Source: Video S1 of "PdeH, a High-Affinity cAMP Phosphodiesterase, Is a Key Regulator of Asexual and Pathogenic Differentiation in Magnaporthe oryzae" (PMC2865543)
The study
The authors delete the genes for two enzymes that break down cAMP, PdeH (high affinity) and PdeL (low affinity), examine spore formation, infection structures and plant infection, and tag each enzyme to see where it is in the cell.

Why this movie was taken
It is part of the live imaging of PdeH during early infection-related development. It shows germinating conidia (asexual spores) of a pdeH deletion strain expressing GFP-PdeH from the MPG1 promoter. Green is GFP-PdeH; there is no other marker. Single panel, epifluorescence microscopy, 58 frames. The printed clock runs from 120 m to 137 m, read as minutes after inoculation (caption: 2-3 h post inoculation), so about 18 s per frame if evenly spaced. The white bar has no printed length; the matching figure made from the movies gives 10 µm, but it is not certain that this applies here.

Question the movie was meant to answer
Where is GFP-PdeH in germinating conidia, and does its distribution change over time?

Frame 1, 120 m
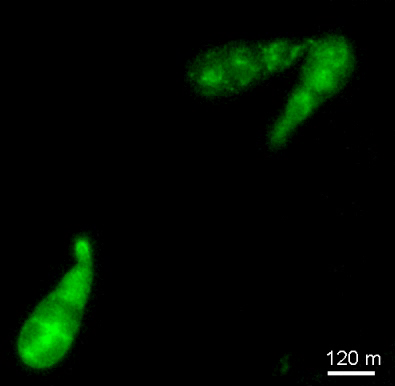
These are conidia of the rice blast fungus, normally three-celled spores divided by septa. In *M. oryzae* generally, a germ tube emerges from an end cell, senses a hard, water-repellent surface, and raises cAMP through adenylate cyclase. This activates protein kinase A and commits the tip to forming an appressorium, the cell that breaches the leaf. PdeH hydrolyses cAMP, so its location could determine where and for how long that signal persists. Here GFP-PdeH is the only PdeH present, but the MPG1 promoter drives it, so its abundance may not be native.

At 120 min the lower conidium has germinated: a short germ tube projects from its tapered end, probably the apical cell. GFP-PdeH fills the spore's cytoplasm and extends into the tube, where it is strong in the rounded tip but nearly even from edge to centre, so the tip shows cytoplasmic filling and no distinct cortical pool. It also marks bright bands across the swollen part of the spore, probably near a septum or in cytoplasm squeezed between vacuoles; the darker areas may be those vacuoles. Of the other two conidia, one carries patchy, granular signal, perhaps on vesicles or other internal membranes, and the other is more diffuse; neither shows a clearly separate germ tube. Enzyme distribution therefore already differs between spores. Blur from epifluorescence leaves membrane and cytoplasmic pools hard to separate.

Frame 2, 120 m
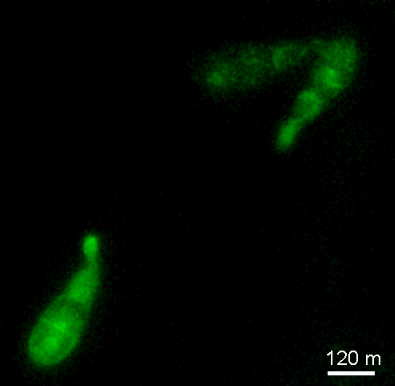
The germinated conidium keeps GFP-PdeH in its germ tube, and the tube does not measurably lengthen within this clock minute. Signal has dimmed in all three spores at once, which points to bleaching or a focus shift rather than enzyme breakdown. The tip has lost less than the spore body, so it now about matches the bands there. PdeH therefore remains well placed to limit cAMP at the tip, although cytoplasm packed into a narrow tube could give the same pattern. The three spores lose very different fractions of their signal, about a fifth, a seventh and nearly half, which bleaching alone would not do, so focus has probably changed too. The tip still looks evenly filled, with no cortical pool.

In the more diffuse of the other two conidia, GFP-PdeH now outlines a rounded, darker interior in the tapered part, probably enzyme at the cell periphery or cytoplasm around a vacuole. Beyond a constriction lies a narrow, brighter end segment; I earlier saw no separate germ tube here, but this may be one, or simply the apical cell. The granular spore has faded most, leaving only a few patches.

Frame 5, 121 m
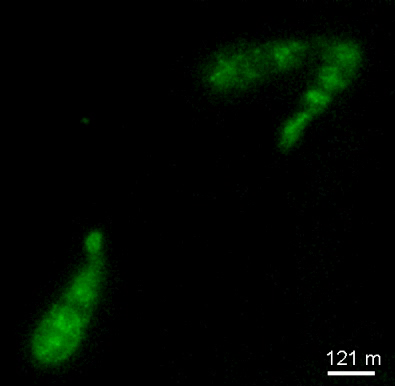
The conidia are rearranging the contents that carry GFP-PdeH within tens of seconds, while their outlines barely change. In the diffuse spore, the rounded dark interior near the constriction is lost: GFP-PdeH there first breaks into bands, then becomes a compact bright patch beside a dim gap. Large vacuoles shifting and squeezing the cytoplasm would probably do this, though a focus change could contribute. The narrow end segment now shows signal further back toward the spore body, but its tip has not advanced, so this is redistribution rather than growth.

In the germinated conidium, the tube moves with the whole spore and does not clearly extend. GFP-PdeH persists in the rounded tip but dims along the neck, and its signal in the spore body is more clumped.

The granular spore's patches have brightened again, so its earlier fading cannot be bleaching alone; focus or movement of PdeH-bearing structures fits better. Its brief puncta could be vesicles, but none can be followed.

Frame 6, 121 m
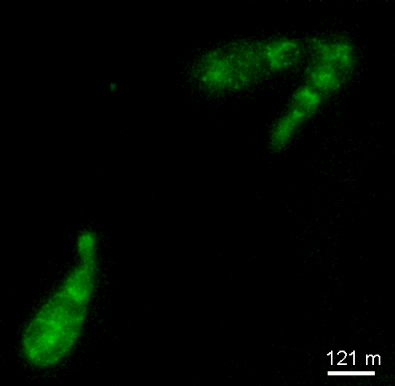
The germinated conidium now shows its internal compartments, and GFP-PdeH appears to follow the cell margins as well as fill the cytoplasm. A fine line of signal crosses the swollen part of the spore and joins a thin bright rim, while a bright wedge marks the base of the tapered cell that bears the tube. The line is probably a septum, where two plasma membranes lie back to back, which would fit the three-celled layout and suggest a cortical PdeH pool. Cytoplasm squeezed between vacuoles remains possible. All three spores jump sideways together as this detail appears, so a refocus has probably exposed a pattern already there; a band lay in much the same place at the start.

GFP-PdeH is again continuous along the germ tube's neck, so the earlier dimming there was not lasting depletion. The tube has not lengthened.

In the granular spore, PdeH now rings a small dark interior, probably a vacuole. Beside the other spore's constriction, the compact patch has spread into an arc around a dim space, consistent with vacuoles reshaping the cytoplasm, though the new focus could also show a different level of it.

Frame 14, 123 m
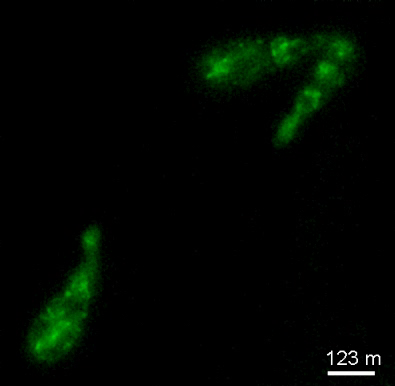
GFP-PdeH in the germinated conidium first resolves into a beaded cell-edge rim, then into a more granular and streaked pattern. During clock minute 122 a thin dotted rim follows much of the swollen part, around a bright central patch, which supports a pool at or near the plasma membrane. By 123 min the rim and the line across the swollen part fade together, leaving scattered puncta and a streak along the spore's long axis. Because the outline softens at the same time, the spore is probably drifting out of focus, so the loss of the line does not rule out a septum. The axial streak is probably cytoplasm between vacuoles, while the puncta may be vesicles or other PdeH-bearing membranes. PdeH remains at the tube tip, but the tube has not measurably grown, since the whole spore shifts.

In the spore with the narrow end segment, the arc at the constriction condenses into a band, then opens into a ring, as expected if a vacuole moves or swells there. The segment first dims and then brightens without advancing.

In the granular spore, the ring persists, and one punctum stays nearly still through clock minute 122; a small loop lies near its place early in minute 123, then vanishes. This gives no evidence of directed transport.

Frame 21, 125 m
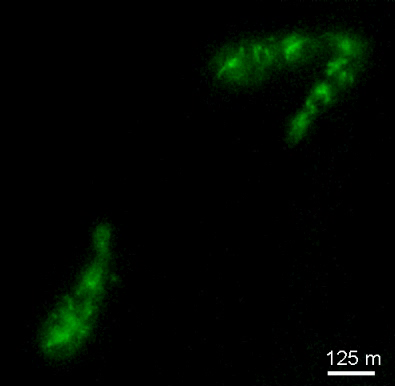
GFP-PdeH now outlines a longer-lived internal compartment while finer strands appear in the other spores. In the spore with the narrow end segment, the ring beside the constriction persists for more than a clock minute, sharpening and elongating before its rim breaks into a bright cap and smaller clumps. That persistence fits an organelle that excludes the enzyme, probably a vacuole, though a nucleus is possible; PdeH may sit on its membrane or in the thin cytoplasm around it. The break comes as all three spores jump sideways together, so a change of focus may have caused it. The segment itself does not advance.

The other two spores turn hazy while the ring sharpens, so focus has probably drifted toward the tube end of the ringed spore. In the granular spore, the earlier ring closes into a compact patch, and short, fine streaks appear during clock minute 125, some crossing the spore. These could be strands of cytoplasm between small vacuoles or PdeH on tubular membranes. In germinating *M. oryzae*, Rgs1, another regulator of this cAMP pathway, lies on mobile tubules and vesicles of late-endosomal type (PMC3731250), but nothing here identifies the streaks.

The germinated conidium briefly becomes streaky, then more clumped. Its tube does not measurably lengthen, and its tip dims only a little relative to the spore body, too little to mean that enzyme has left it.

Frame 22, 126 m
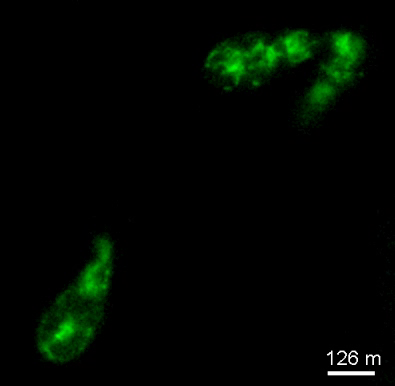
GFP-PdeH again shows a cell-edge pool, much as it did at 122 min. In the germinated conidium, a thin, beaded rim follows much of the swollen part and one flank of the tapered cell, while a separate bright patch remains deep inside. The rim is probably enzyme at or just beneath the plasma membrane, although a thin layer of cytoplasm pressed outward by vacuoles would look similar. The granular spore agrees, with a peripheral arc, a few puncta near its margin and a reticulate interior that could be vesicles or cytoplasm between vacuoles.

The third spore's narrow end segment nearly disappears and the ring beside it blurs into a smooth patch, just as haze clears from the other two. A focus change explains this better than enzyme loss or vacuole collapse, since the view matches that of four minutes earlier more closely than the frame just before. It probably also explains why both germ tubes look shorter, rather than retraction. Tip brightness therefore cannot be read as enzyme amount without allowing for focus.

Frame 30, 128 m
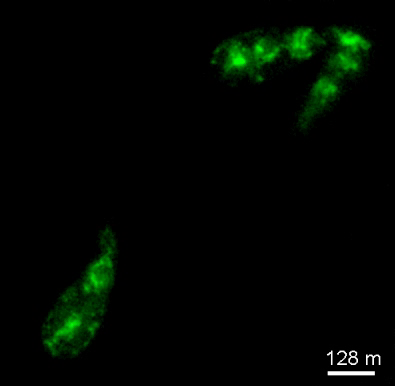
GFP-PdeH now surrounds a round, enzyme-poor compartment in the germinated conidium's tapered cell. The ring emerges from a filled patch late in clock minute 126 and persists to 128, through changes in overall brightness, so it is probably a real organelle. A vacuole is likely, but a nucleus is possible, and PdeH could be on its membrane or in the cytoplasm around it. The axial streak in the swollen part also persists, while the cell-edge pool breaks into puncta. The tube stays dim and does not clearly lengthen.

The granular spore changes faster: its mesh condenses into a bright patch in the broad end, and a ring opens in the middle during minute 127, then partly closes, as shifting vacuoles might cause. A punctum near its margin stays almost in place relative to the spore, so it is not visibly transported.

The third spore's narrow segment gradually returns as a faint, tapering process, supporting my view that focus, not enzyme loss, hid it.

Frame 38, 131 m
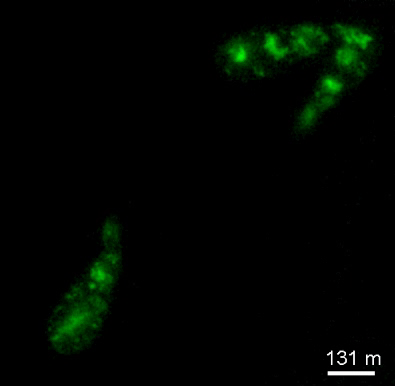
GFP-PdeH reappears in both germ-tube-like ends together, so the end patch in the third spore is probably coming back into focus rather than accumulating. A faint, even taper at 128 min has become a rounded patch by 130, set apart by a dimmer stretch from the bright mass at the segment's base, and it persists to 131. A similar end patch was visible at 124-125 min, before focus changed, and the end has only returned to where it was then. The other conidium's tube brightens in step, which a shared focus drift explains and local cytoplasmic flow would not.

In the germinated conidium, the ring in the tapered cell closes into a patch with a punctum beside it by 130. The enzyme-poor organelle has probably shifted or left focus. PdeH signal returns to the rounded tube tip, without clear lengthening or swelling into an appressorium; the axial streak persists and the rim stays punctate.

The granular spore now holds PdeH in three main masses, perhaps one per cell. The middle one changes from a cup to a compact patch to a crescent, while its neighbour opens into a ring and then a mesh, so enzyme-excluding compartments, probably vacuoles, keep reshaping.

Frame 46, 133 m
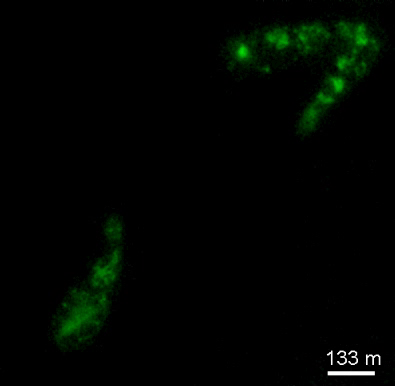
GFP-PdeH in the third spore is being reshaped around a small enzyme-poor compartment at the base of the narrow segment. The bright cap there curls into a cup around a dark space by minute 132, then separates into two clumps by 133, as expected if a vacuole swells or slides through the thin cytoplasm. Beyond it, the dimmer stretch fills in and the segment brightens, probably still returning to focus, because the other conidium's tube brightens too. Its end lies about as far from the base as at 121-125 min, so it has not grown. In the broad part, a compact patch also breaks into clumps and small loops.

The germinated conidium's tapered cell changes from a patch with a punctum to a mesh with a streak along one flank, while the axial streak in the swollen part persists. Its tube neither lengthens nor swells. The granular spore keeps its three masses, and the end mass stays compact and bright, so PdeH is reorganising mainly within cells, with no visible transfer between them.

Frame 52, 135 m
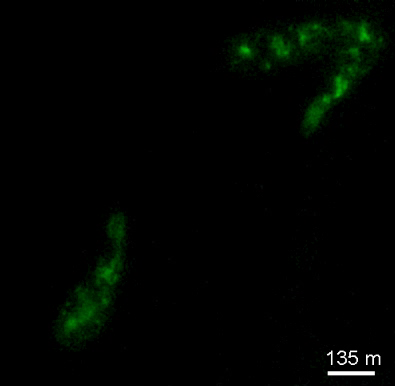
GFP-PdeH in the third spore's narrow segment has settled into a smooth fill, while the adjoining spore body stays clumped. The small dark compartment at the segment's base is lost: the clump on its outer side shrinks to a thin bridge during minute 134, and the inner clump stretches lengthwise by 135. A vacuole has probably collapsed, moved back or left focus, letting cytoplasm occupy the space. The smooth segment beyond a pinched neck now resembles the other conidium's germ tube, which favours a germ tube over an apical cell, but it does not lengthen.

In the germinated conidium, PdeH again bridges the tube's neck. For about a minute at 134-135 min the tip is modestly brighter along both edges than in its centre, by roughly a fifth, whereas it was evenly filled when last as well focused, at 123-125 min. A cortical pool may be starting to show there, but a vacuole or nucleus excluding PdeH from the tip's centre would look the same. The tapered cell's mesh condenses into a patch, and the axial streak becomes clumpier.

The granular spore keeps its compact end mass and marginal punctum nearly in place while the neighbouring masses open and close. Some PdeH-bearing structures are therefore stable for minutes while the surrounding cytoplasm reshapes.

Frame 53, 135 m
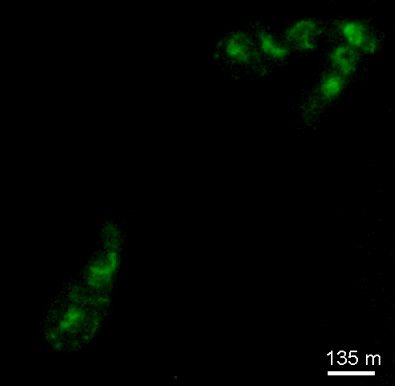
Within about 18 s the view of all three conidia changes at once, and GFP-PdeH in the third spore is again seen as three masses: a bright patch in the broad end, a ring around a dark space in the middle, and a compact round patch at the base of the narrow segment. The spores jump sideways together and now look more like they did at 129-130 min than in the frame before, so focus has changed and this is probably not a sudden rearrangement. If each mass fills one cell of a three-celled conidium, the segment beyond is a fourth compartment, which strengthens the germ tube reading. That tube dims sharply and so does the other conidium's, while the latter's punctate rim sharpens, as expected if focus has left both tubes. Neither tube grows, and their apparent shortening comes with the same jump.

In the germinated conidium's tapered cell, PdeH forms a curved band joined to a streak along one flank, probably cytoplasm pressed between vacuoles. The axial streak appears as a shorter central patch.

The granular spore's end mass looks broader, its neighbour is a crescent, the third curls around a dark space, and the marginal punctum fades. Because focus changed, these differences do not show that the end mass or punctum was unstable.

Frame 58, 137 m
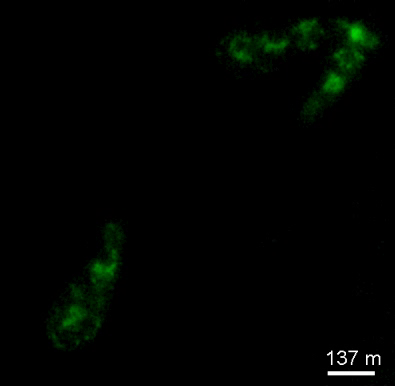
GFP-PdeH keeps its compartment-by-compartment layout while the contents of individual cells rearrange. In the third spore, the patches in the broad end and at the germ tube's base persist through clock minute 136, but the middle ring breaks into a mesh of clumps and small loops, probably as one vacuole fragments or several shift into view. The tube beyond stays dim and does not advance, so the three-mass layout continues to favour a germ tube.

In the granular spore, the end mass opens around a dark interior and its neighbour flattens from a crescent into a band. The germinated conidium retains its central patch and punctate rim, while the tapered cell's band contracts into a notched patch and PdeH still reaches into the tube. Focus is steady over these last two minutes, so these are probably real rearrangements.

Over these 17 minutes, PdeH distribution is dynamic, combining cytoplasmic, probable cell-edge and organelle-surrounding pools. The tips of both tubes brighten and dim together with focus, so the movie shows no enrichment or loss specific to a tip. Neither tube grows or swells when views at similar focus are compared; a developmental pause or stress from illumination is possible. Without membrane or vacuole markers, the organelles remain unidentified.

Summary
In rice blast conidia, cAMP made by adenylate cyclase activates protein kinase A, which helps commit the germ tube tip to forming an appressorium. PdeH degrades cAMP, so its location could set where that signal lasts. At 120 min, one conidium has a short germ tube and GFP-PdeH fills its cytoplasm and tube fairly smoothly; a second probably has a tube too, while the third already looks granular. From 121 to 123 min, signal outlines compartments and forms a beaded rim at the cell edge; at 124-125 min a ring encloses an enzyme-poor organelle, probably a vacuole. From 126 to 137 min, the rim is seen again and PdeH lies largely in separate masses, perhaps one per cell in two of the spores, which open, close and break up within tens of seconds to minutes. The abrupt changes at 121, 126 and 135 min are largely refocusing: all spores change together, and the later two views resemble ones seen minutes before. Overall signal falls several-fold, at least partly through bleaching. Neither tube lengthens or swells, and no appressorium forms.

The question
The movie answers this partly. GFP-PdeH is in the cytoplasm of the conidium and germ tube (120-121 min), probably at or near the plasma membrane (rim at 121-122, 126-128 and 135-137 min), and in puncta, clumps and rings that may be vesicles, other membranes or cytoplasm around vacuoles. Its distribution changes, from smoother to patchier in the two more diffuse spores, with continual local rearrangement in all three. The germinated spore is clearly clumpier at 126-128 than at 122 min in a similar focus, although cleared haze and display contrast may add to this. Tip brightness rises and falls together in both tubes with focus, so it shows no tip-specific enrichment or loss. The tip is evenly filled at first and only weakly brighter at its edge at 134-135 min. In the companion movie of this reporter at 4-5 h, a swelling tip has a rim about two or more times as bright as its centre, so a strong cortical pool is not yet present here. No second marker identifies the compartments, and MPG1-driven expression may not reflect native abundance.

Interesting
1. PdeH gathers into about one mass per conidial cell, with no visible transfer between cells (133, 137 min). Wild-type conidia carry three nuclei (PMC5266329), so each cell might control its own cAMP, perhaps around its nucleus. Confidence in the layout is moderate, in the meaning low. Test: confocal imaging with nuclear and septal markers, plus a cAMP sensor.

2. Diffuse signal gives way to clumps and rings in two spores. Enlarging vacuoles could squeeze the cytoplasm, or PdeH could move onto membranes; other parts of the cAMP pathway lie on tubular and vesicular late endosomes in this fungus (PMC3731250). Focus and loss of visible diffuse signal could mimic part of it. Confidence in the change is moderate, in the cause low. Test: co-image free cytosolic mCherry with vacuole and endosome markers at fixed focus; only membrane recruitment should separate PdeH from mCherry.

3. The germ tubes stall for 17 minutes: at similar focus their ends stay within about half a micrometre, if the bar is 10 µm. This could be a pause before appressorium formation, light stress or an unfavourable surface. The reporter strain does form appressoria in the 6-7 h companion movie, so it is not blocked outright. I am fairly sure about the first conidium, less that the other's segment is a tube. Test: compare tube growth in unilluminated sibling spores and wild type on an inductive surface.

